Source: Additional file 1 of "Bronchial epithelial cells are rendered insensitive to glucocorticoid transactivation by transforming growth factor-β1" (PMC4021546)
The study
The authors treat human airway epithelial cells with the growth factor TGF-β, then with a glucocorticoid such as dexamethasone (Dex), and test whether and how TGF-β alters the cells' glucocorticoid responses.

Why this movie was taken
To follow the glucocorticoid receptor GRα in living cells. BEAS-2B human bronchial epithelial cells were transiently transfected with GRα fused to yellow fluorescent protein (yellow), so only transfected cells glow and the signal shows where the receptor is. Top panel: control cells. Bottom panel: cells treated with 40 pM TGF-β for 24 h before imaging. Both then receive 30 nM Dex; a '+ 30nM Dex' label is on screen in the last frame. The caption mentions phase contrast, but the frames show fluorescence. Images were taken every 30 s for 30 min before Dex and 2 h after; the file may not include all of them. A clock (h:min:s) is printed in each panel. Scale bars 50 µm.

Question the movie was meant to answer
Where in the cells is GRα-YFP before and after dexamethasone, and do the location or its timing differ between control and TGF-β-treated cells?

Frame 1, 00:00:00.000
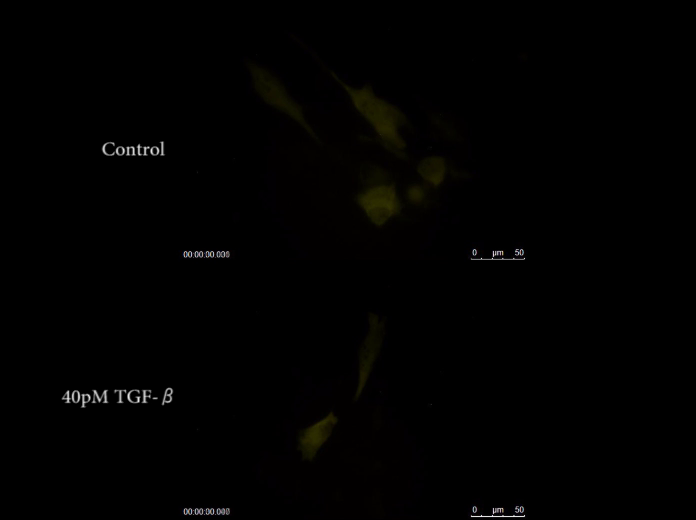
Human bronchial epithelial cells carry the glucocorticoid receptor GRα, a transcription factor that waits for its hormone. From other work, unliganded GRα is held mainly in the cytoplasm by Hsp90 and co-chaperones, which keep its steroid pocket open. Dexamethasone diffuses through the membrane and binds; the complex rearranges, and importins carry the receptor through nuclear pores, usually within tens of minutes, to activate or repress genes. The experiment asks whether 24 h of TGF-β changes where the receptor rests, or its journey after Dex; a normal journey would place any altered steroid response at another step.

At clock zero, before Dex, the receptor appears to be in its resting state. GRα-YFP fills the cell bodies and extends into the tapering processes of the elongated cells, and no cell has a nucleus standing out brightly. In one compact control cell, an oval region, probably the nucleus, is somewhat dimmer than the cytoplasm beside it. The compact TGF-β-treated cell has a still dimmer oval toward its tapered end, and the elongated one is dimmer in its middle, with small dark, nucleolus-like spots, than in its tail. Both groups therefore seem to hold receptor mostly outside the nucleus, so TGF-β alone has not visibly driven it in; light from cytoplasm above and below a nucleus would hide part of the contrast. With so few cells and variable transfection, differences in brightness or shape cannot be assigned to TGF-β.

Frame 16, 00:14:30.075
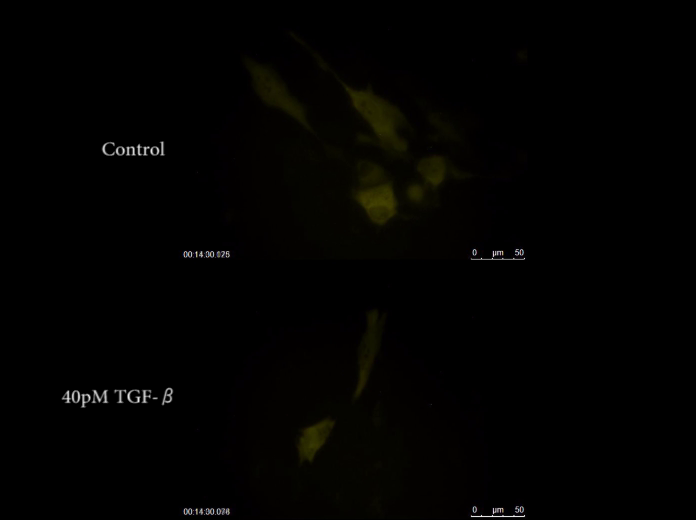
The receptor stays in its resting distribution in both groups over these 14 minutes, with no Dex label yet on screen. GRα-YFP still fills the cell bodies and processes, and no nucleus becomes brighter than its cytoplasm. In the compact control cell, the probable nucleus remains an oval slightly dimmer than the cytoplasm around it, and the dim oval in the compact TGF-β-treated cell persists too, which supports the reading that unliganded receptor is mostly cytoplasmic.

This stable baseline matters because imaging alone has not driven the receptor inward, so a later nuclear shift could more confidently be attributed to hormone. A steady pattern need not mean immobile molecules: in other cells, unliganded receptor shuttles through nuclear pores while import and export balance.

Most cells look brighter, but the background rises too, so this is not good evidence for new receptor. The compact control cell's neighbour is different: its cytoplasm brightens more than twofold, clearly more than similarly dim cells, and a dim area appears inside it. It may still be building up the fusion protein after transfection, or may be thickening or coming into focus. The compact TGF-β-treated cell slightly reshapes its edges, probably ordinary motility, without redistributing its receptor.

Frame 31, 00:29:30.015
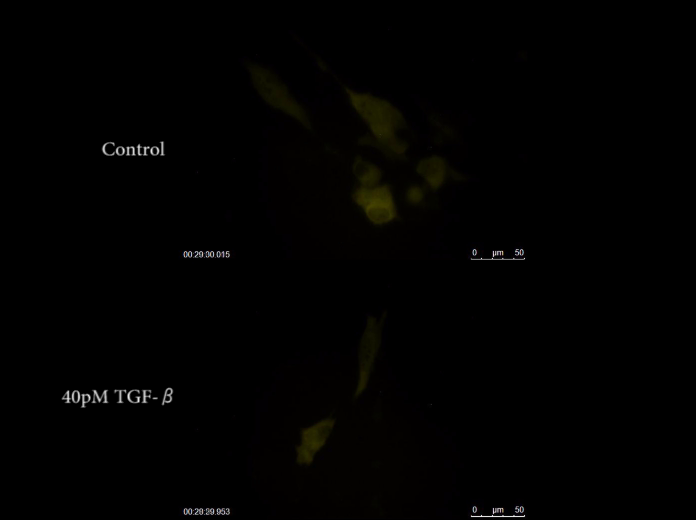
GRα stays in its resting distribution to the end of the nominal half-hour baseline, and still no Dex label is on screen. In the compact control cell, GRα-YFP leaves the oval nucleus dimmer than the surrounding cytoplasm, and the compact TGF-β-treated cell keeps its dim oval toward the tapered end. The compact control cell's neighbour now shows a sharp dim, rounded area ringed by receptor, probably its nucleus too, though a vacuole is possible. No nucleus in either group has gained receptor over its cytoplasm, so import has not overtaken export and retention, with or without TGF-β.

That neighbour draws itself into a more rounded body and keeps the brightness it gained earlier, while other cells fade back; the same receptor packed into a thicker cell, or continued expression of the fusion protein, could explain this. The compact control cell draws in and rounds its corners slightly, and the compact TGF-β-treated cell becomes more lobed at one end. All this probably reflects ordinary remodelling of actin and adhesions. Most cells and the background dim late in the interval, so the fading cannot be read as receptor loss; the nucleus-to-cytoplasm contrast within each cell is the safer measure once Dex arrives.

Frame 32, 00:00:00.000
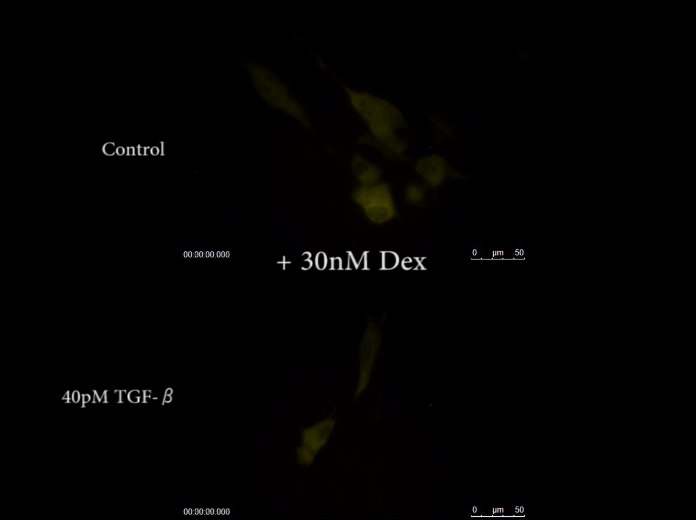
GRα has not yet visibly responded to hormone in either group. The Dex label is on and the clock reads zero, so this is probably the start of the post-Dex series; the real gap since the last baseline image is not shown. In the compact control cell, GRα-YFP still leaves the oval nucleus dimmer than the cytoplasm, and its neighbour keeps its dim rounded area. The TGF-β-treated cells show no bright nucleus either: the compact one keeps a dim oval toward its tapered end, probably its nucleus, and the elongated one stays dimmer in its middle, around its dark spots, than in its tail.

This fits the expected delay: Dex must enter, bind and remodel the Hsp90 complex before enough receptor is imported to change the pattern. The elongated cells dim slightly while the compact ones do not; with no nucleus brighter in exchange, this small loss is not import, and slight changes in illumination or cell thickness could explain it.

The frames so far therefore support a similar resting location with and without TGF-β, in few cells. Whether Dex-driven import or its timing differs cannot be judged before import begins.

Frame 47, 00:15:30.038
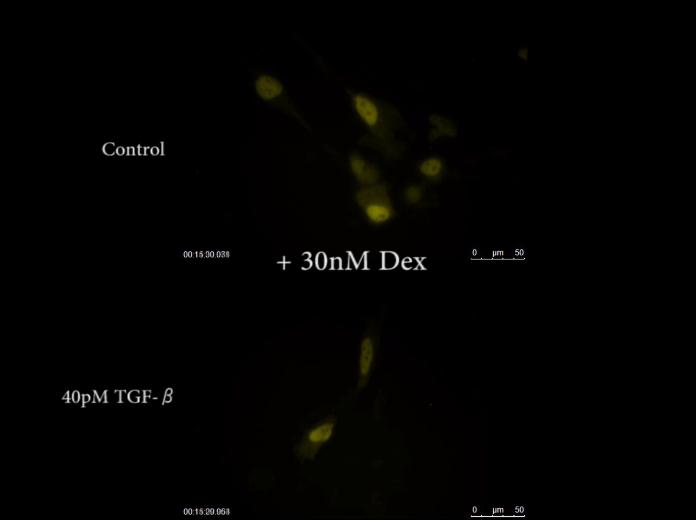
GRα has now moved into the nucleus in response to Dex, with similar timing in control and TGF-β-treated cells. Nuclear signal starts to gain on the cytoplasm within about 2 to 3 minutes in both groups, and the compact control cell's dim nucleus blends into its cytoplasm. Nuclei stand out by about 4 to 5 minutes, clearly lead by 7 to 10, and are still gaining at 15:30, when both clear TGF-β-treated nuclei are about three times as bright as their cytoplasm. As GRα-YFP drains from processes and cell bodies, relocation explains this better than new synthesis. Import probably now outpaces export, with DNA binding helping retain receptor.

Weakly expressing cells respond too. The faint control cell, a diffuse haze before Dex, condenses by about 6 minutes into a lobed nucleus with dark spots, roughly three times brighter than at the start. A faint round nucleus, probably a third TGF-β-treated cell, begins to emerge beyond the compact one.

Dark spots inside the nuclei are probably nucleoli, which the receptor largely avoids. The compact control cell's neighbour concentrates receptor less strongly, but its formerly dim area fills, favouring a nucleus over a vacuole. The compact TGF-β-treated cell's dim oval likewise proves nuclear.

With two clear TGF-β-treated cells, a small delay could be missed, and import does not prove normal transcription.

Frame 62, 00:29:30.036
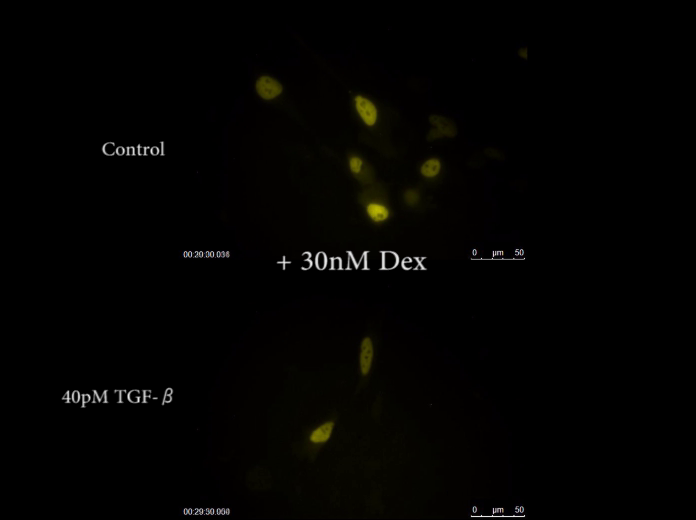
GRα import is still filling nuclei in both groups and now slowing toward completion. The well-resolved nuclei brighten by a further quarter to a half over these 14 minutes while the cytoplasm and processes keep dimming, so relocation continues and the cytoplasmic fading is not simply bleaching. Most of this gain comes in the first ten minutes. The compact control cell shows it best, its broad cytoplasmic signal fading as its nucleus brightens.

Both clear TGF-β-treated cells follow the same course, leaving only faint receptor in the compact cell's body and the elongated cell's processes. Measured against their level now, both had half their nuclear rise by about 10 minutes after Dex, and the well-resolved control nuclei by about 10 to 14, so no TGF-β delay is evident in this small sample. The faint third TGF-β-treated nucleus also strengthens.

The compact control cell's neighbour is the slowest clear responder: its small nucleus resolves by about 20 minutes and roughly doubles in brightness while its cytoplasm dims only slightly. Receptor load or import capacity could explain such laggards.

Receptor still avoids the probable nucleoli. Stable accumulation probably reflects continued exchange, with Dex-bound receptor imported and retained faster than it leaves. The faint, lobed control nucleus also brightens somewhat and keeps its dark spots, so even this weakly expressing cell has responded.

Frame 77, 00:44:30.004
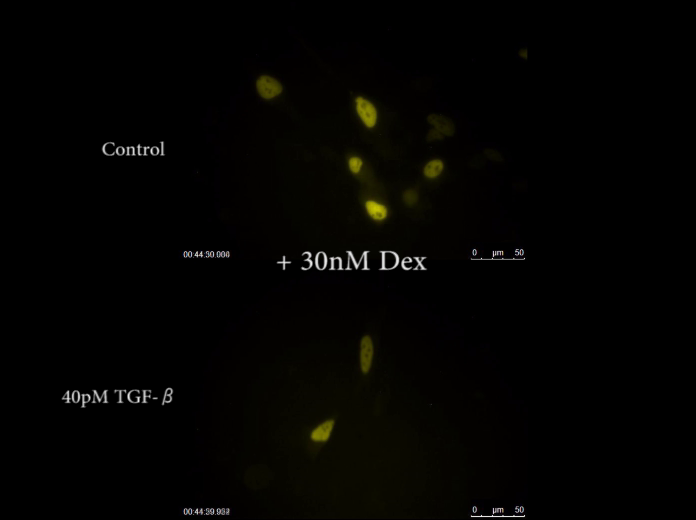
GRα has reached a nuclear plateau in nearly all responding cells, with control and TGF-β-treated cells ending in the same state. Most control nuclei and both clear TGF-β-treated nuclei change by no more than about a tenth over these 15 minutes, while the last faint signal in cell bodies and processes fades only slightly further. The slow neighbour of the compact control cell is the exception: its small nucleus brightens by about a third and sharpens, yet its cytoplasm hardly dims. The cell as a whole grows brighter, so import alone may not explain this; it may still be making the fusion protein and passing it straight into the nucleus, or may be thickening.

A plateau this long suggests that Dex is still available and keeps receptor ligand-bound; in other cells, individual Dex-activated receptors bind DNA for only seconds and keep exchanging (PMC3954550), so steady brightness need not mean fixed molecules. The receptor still spares the probable nucleoli. TGF-β shows no sign of weakening nuclear retention in the two clear cells, and the faint third one holds its signal too, although this says nothing about transcription. The faint lobed control nucleus also keeps its receptor, and its oval and smaller lobe begin to separate, suggesting two adjoining nuclei.

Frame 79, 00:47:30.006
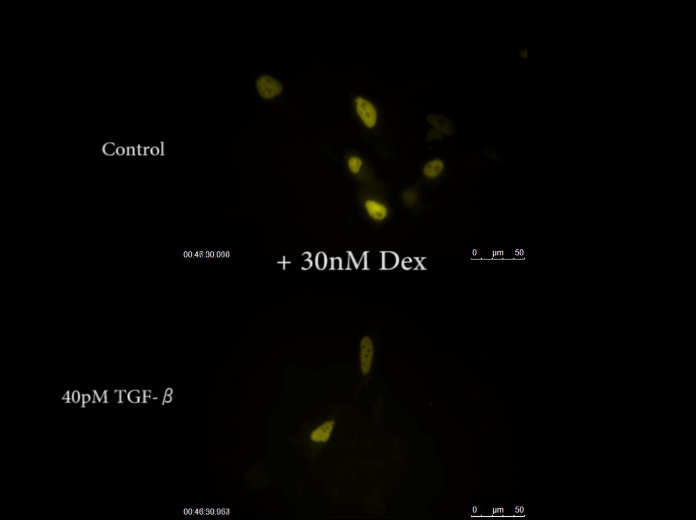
GRα stays at its nuclear plateau in both groups, with no resolvable redistribution over this short interval. Both clear TGF-β-treated nuclei and the well-resolved control nuclei keep their receptor and still show the dark, probable nucleolar spots. Even the slow control neighbour shows no gain beyond the shared brightness change, and the faint cytoplasmic signal between it and the compact cell persists, so any remaining gain there is too slow to detect over so few minutes. Slight dimming affects cells and background alike and does not show export or degradation.

The movie therefore supports the same route in both groups: mainly cytoplasmic receptor before Dex, a nuclear shift beginning within minutes, then sustained retention. If TGF-β alters glucocorticoid responses, these few cells favour a step after nuclear entry, such as cofactor recruitment or transcription, which this reporter cannot show.

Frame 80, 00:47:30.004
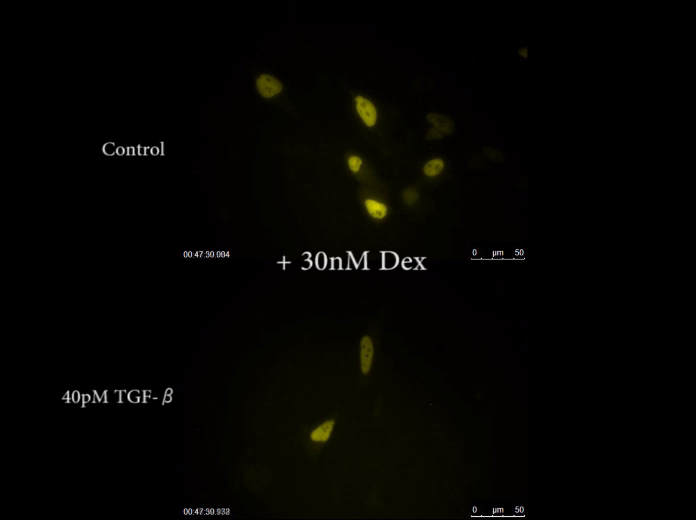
GRα remains at its Dex-induced nuclear plateau in both groups; at most about a minute has passed, so no new biological step is expected or visible. The well-resolved control nuclei and both clear TGF-β-treated nuclei keep their receptor and spare the same probable nucleoli, and the slow control neighbour still has faint cytoplasmic receptor beside its nucleus. Nuclei, weak cells and background all brighten together, which no cell could achieve by import or synthesis at this speed, so it is a change in illumination or display rather than biology.

The brighter image shows the weakest cells well. The faint lobed control nucleus is an oval with dark, nucleolus-like spots beside a smaller lobe, so it is probably two adjoining nuclei, either in one binucleate cell or in two cells, each holding little receptor.

The conclusion stands: TGF-β causes no evident defect in receptor entry or retention in these few cells.

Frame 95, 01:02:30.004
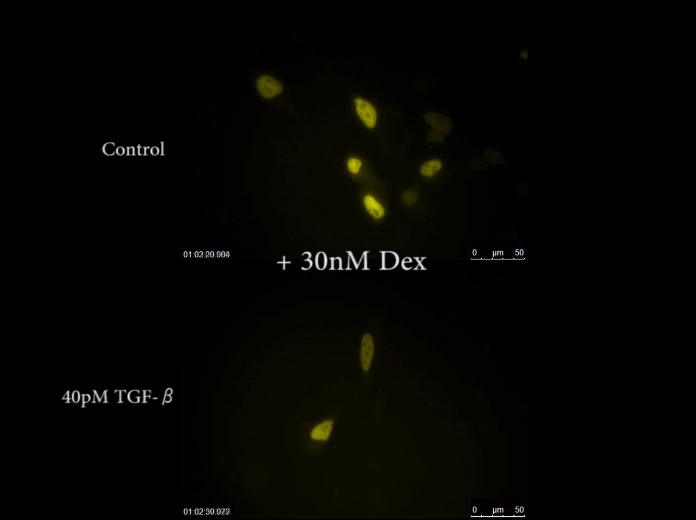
GRα holds its nuclear plateau past the first hour after Dex in most cells, while several nuclei are moved and reshaped. The compact control cell's nucleus narrows, turns and shifts about 4 µm closer to its slow neighbour, yet keeps its receptor and its dark, probable nucleolar spots. The small control nucleus on the far side of the group elongates and slides almost 3 µm toward the others, and the two parts of the faint lobed nucleus draw further apart. The compact TGF-β-treated cell's nucleus becomes a little blunter. Cytoskeletal forces during ordinary motility probably cause this, though rotation or a focus change could contribute; the changes are too few and varied to pin on Dex or TGF-β.

The slow control neighbour still gains: its nucleus brightens by about a fifth while the other clear nuclei change little, and by now it nearly matches the compact cell's. The cell's total signal rises too and faint cytoplasmic receptor persists, so continued supply of receptor, followed by import, fits better than a fixed pool slowly emptying; a thickening nucleus could add to it.

Receptor is not visibly returning to the cytoplasm in either group, which suggests that ligand still sustains nuclear retention. The clear TGF-β-treated cells therefore show no early loss of receptor over this hour.

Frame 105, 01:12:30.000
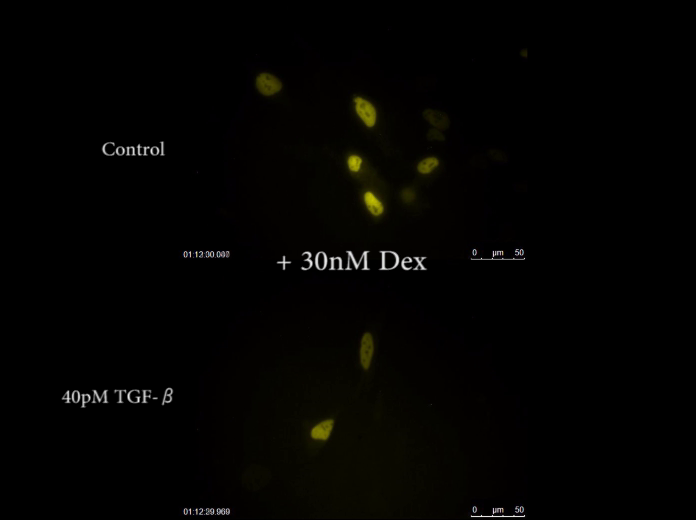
GRα stays at its nuclear plateau in control and TGF-β-treated cells over these ten minutes, so neither group has begun to return receptor to the cytoplasm more than an hour after Dex. Continued ligand probably keeps import and retention ahead of export. The clear nuclei still spare their probable nucleoli, including those of both TGF-β-treated cells, so the receptor's broad distribution within the nucleus has not visibly changed either.

The slow control neighbour still has faint cytoplasmic receptor beside its nucleus; that nucleus dims less than most others, so any further gain is down to a few percent. Cells and background dim together in both panels at the end, so the fainter nuclei and cytoplasm do not show receptor loss or a last burst of import.

Most control cells shift together by about 2 µm, probably stage drift. The small control nucleus on the far side of the group also slides about 3 µm sideways toward the others, which they do not share, so the cell is probably moving its nucleus by its own cytoskeletal forces. Its receptor stays inside. The compact control nucleus keeps its narrow outline and its spacing from the slow neighbour barely changes, while a dark gap now separates the oval and smaller lobe of the faint control pair, as expected for two nuclei.

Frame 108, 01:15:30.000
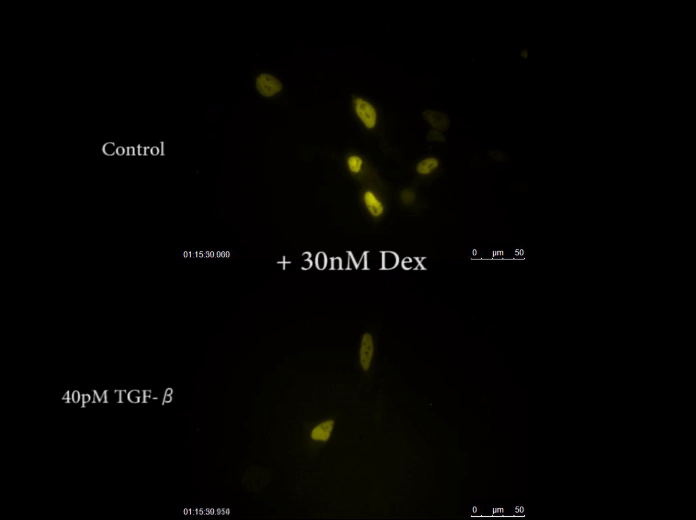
GRα stays at its nuclear plateau in control and TGF-β-treated cells, with no resolvable redistribution over these three minutes. The clear nuclei keep their receptor while their cytoplasm stays dark or very faint, so export has not begun to win more than 75 minutes after Dex. The probable nucleoli keep the same arrangement inside both TGF-β-treated nuclei, so neither nucleus has visibly rotated or reorganised. The slow control neighbour still has a trace of cytoplasmic receptor beside its nucleus, with no measurable further import. Small brightness changes are no larger than the usual flicker, and the slight shift shared by cells gives no evidence of migration.

The faint round nucleus beyond the compact TGF-β-treated cell is easy to see against the darker background. It has held steady contrast since it emerged after Dex, so this third, weakly expressing cell probably imported and kept its receptor too, but it is too dim to time closely and the comparison still rests mainly on two clear TGF-β-treated cells.

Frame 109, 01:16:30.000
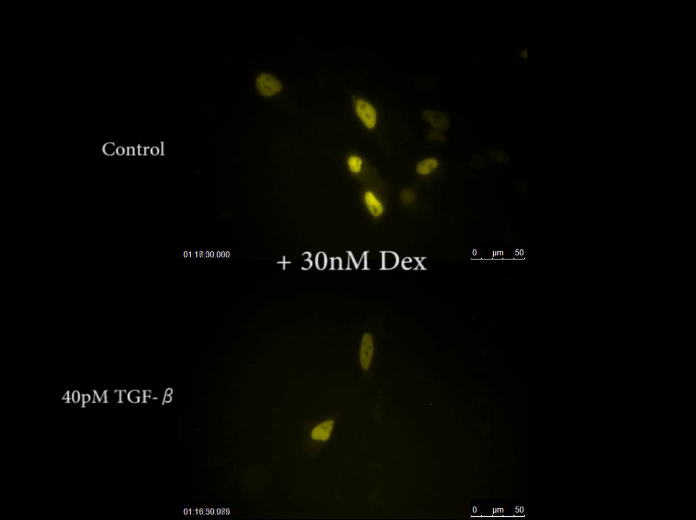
GRα stays at its nuclear plateau in both groups, with no resolvable redistribution in this minute. The well-resolved control nuclei and both clear TGF-β-treated nuclei keep their shape, receptor and dark, probable nucleolar spots.

Faint signal now shows around the compact TGF-β-treated nucleus, in the process above one elongated control nucleus, and between the compact control cell and its slow neighbour. It could be mistaken for receptor starting to leave the nucleus, but the background lifts in both panels at the same moment and the nuclei lose nothing. More likely, the cytoplasm holds a small residual pool of receptor, perhaps with some autofluorescence, that is usually too dim to see. A small pool would fit continued exchange through the nuclear pores, with Dex-bound receptor strongly favouring the nucleus.

Because this faint signal appears with and without TGF-β, it gives no evidence of a retention difference. The possible third TGF-β-treated cell remains too dim to help.

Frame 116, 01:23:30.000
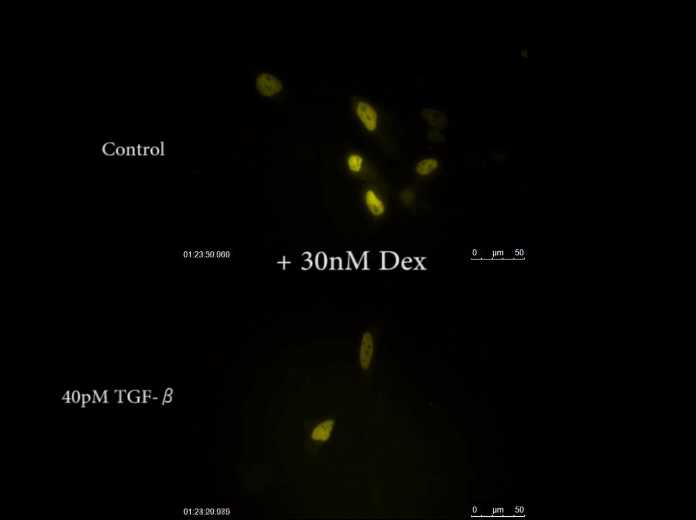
GRα stays at its nuclear plateau in both groups over these seven minutes, while two control nuclei are moved or reshaped without losing receptor. The upper elongated control nucleus slides about 2 µm toward the slow neighbour while its other neighbours stay nearly still, so this is local movement rather than stage drift. The compact control nucleus develops a shallow waist and its probable nucleolar spots look rearranged. Actin or microtubule forces during ordinary motility probably move and bend these nuclei, although tilt or focus could contribute to the new outline. Receptor still fills both, so neither change disturbs retention.

Both clear TGF-β-treated nuclei keep their shape, receptor and spared spots. The faint cytoplasmic signal noted last time weakens along with the background, and no nucleus gains contrast over its cytoplasm to match, which further argues against that signal having been the start of export. More than 80 minutes after Dex, neither group shows receptor returning to the cytoplasm.

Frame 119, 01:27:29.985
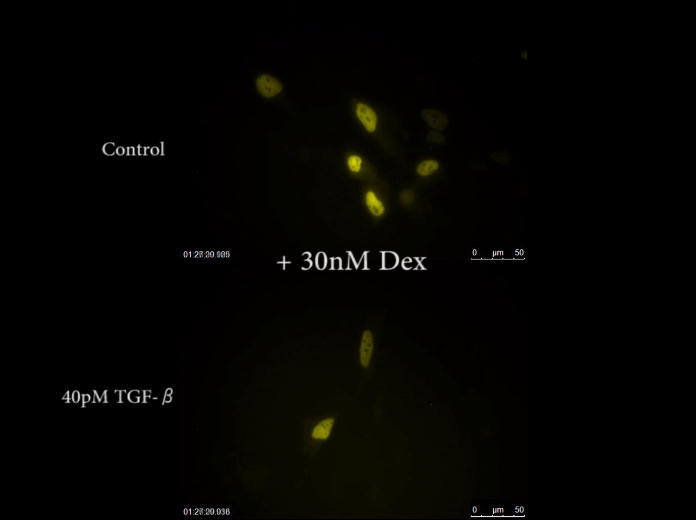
GRα stays at its nuclear plateau in both groups over these four minutes, with no receptor visibly returning to the cytoplasm almost 90 minutes after Dex. The well-resolved control nuclei and both clear TGF-β-treated nuclei keep their receptor and the same probable nucleolar spots. The compact control nucleus also keeps its shallow waist, so that reshaping has lasted rather than being a momentary blur, and it still does not disturb retention. The upper elongated control nucleus has stopped closing on the slow neighbour. Nuclei within each panel shift together by only 1 to 2 µm, which fits stage drift better than migration.

Faint signal reappears around the compact TGF-β-treated nucleus and, less clearly, in processes near the elongated one, again as the background lifts. Its return without nuclear loss supports the earlier reading of a small residual cytoplasmic pool, perhaps with autofluorescence, rather than export. TGF-β therefore still shows no evident effect on retention in these two cells.

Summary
GRα is a steroid-activated transcription factor. From other work, Hsp90 complexes hold unliganded receptor mostly in the cytoplasm; Dex binding remodels them, importins carry receptor through nuclear pores, and DNA binding helps retain it. Throughout the half-hour baseline, GRα-YFP filled cell bodies and processes in both groups, and the nuclei that could be made out were dimmer than their cytoplasm. After the clock restarted with Dex, nuclear signal began to gain within about 2–3 min and clearly led by 7–10 min. At 15:30, both clear TGF-β-treated nuclei and most control nuclei were receptor-rich while their cytoplasm drained, indicating relocation rather than new synthesis. Nuclei kept filling until about 25–30 min, then stayed at a plateau until filming ended near 1:27:30, with no visible return to the cytoplasm. Weakly expressing cells, including a faint lobed control nucleus and a third, dim TGF-β-treated one, followed the same course. Ligand probably remained available, keeping import and retention ahead of export. Nuclei moved and changed shape without losing receptor. Faint cytoplasmic signal came and went with the background, so it is not evidence of export.

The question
The movie partly answers it. GRα was mainly cytoplasmic before Dex, became nuclear within minutes and stayed there, with no evident difference in location or timing after TGF-β. The baseline and first post-Dex frames show the resting state, 15:30 shows entry, and 47:30 to 1:27:30 show retention. Both clear TGF-β-treated nuclei made half their rise by about 10 min, most control nuclei by 10–14 min. Location is clear, but timing is weaker: only two TGF-β-treated cells are clear, control cells vary more than the groups do, and small differences could be missed. The last hour supports similar retention only up to about 87 min. If TGF-β alters steroid responses, a step after entry is favoured, but transcription is not shown.

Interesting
First, the compact control cell's neighbour never quite reached the others' plateau. At 15:30 its receptor was only weakly concentrated; its nucleus roughly doubled by 30 min and kept gaining past the first hour, ending as bright as the compact cell's. Its total signal also rose, before and after Dex. It may still have been making the fusion protein, as well as, or instead of, importing slowly; rounding up or coming into focus could add to this. The lag and the rise are clear, their cause unknown. Blocking translation during imaging, with confocal stacks to measure total receptor, would separate supply from import.

Second, GRα left dark spots in nuclei of both groups, persisting to the end. They are probably nucleoli, where receptor may find few binding sites. I am fairly confident; a fibrillarin co-label would confirm it, and a YFP-only control would show whether exclusion is receptor-specific.

Third, the compact control nucleus narrowed by 1:02:30 and had a waist by 1:23:30, and another control nucleus elongated and slid several micrometres, all while retaining receptor. Cytoskeletal force could bend and move them, or tilt could mimic bending. I am moderately sure the outlines changed, unsure why. Confocal stacks with a DNA dye and actin or microtubule inhibitors, with and without Dex, would separate these.

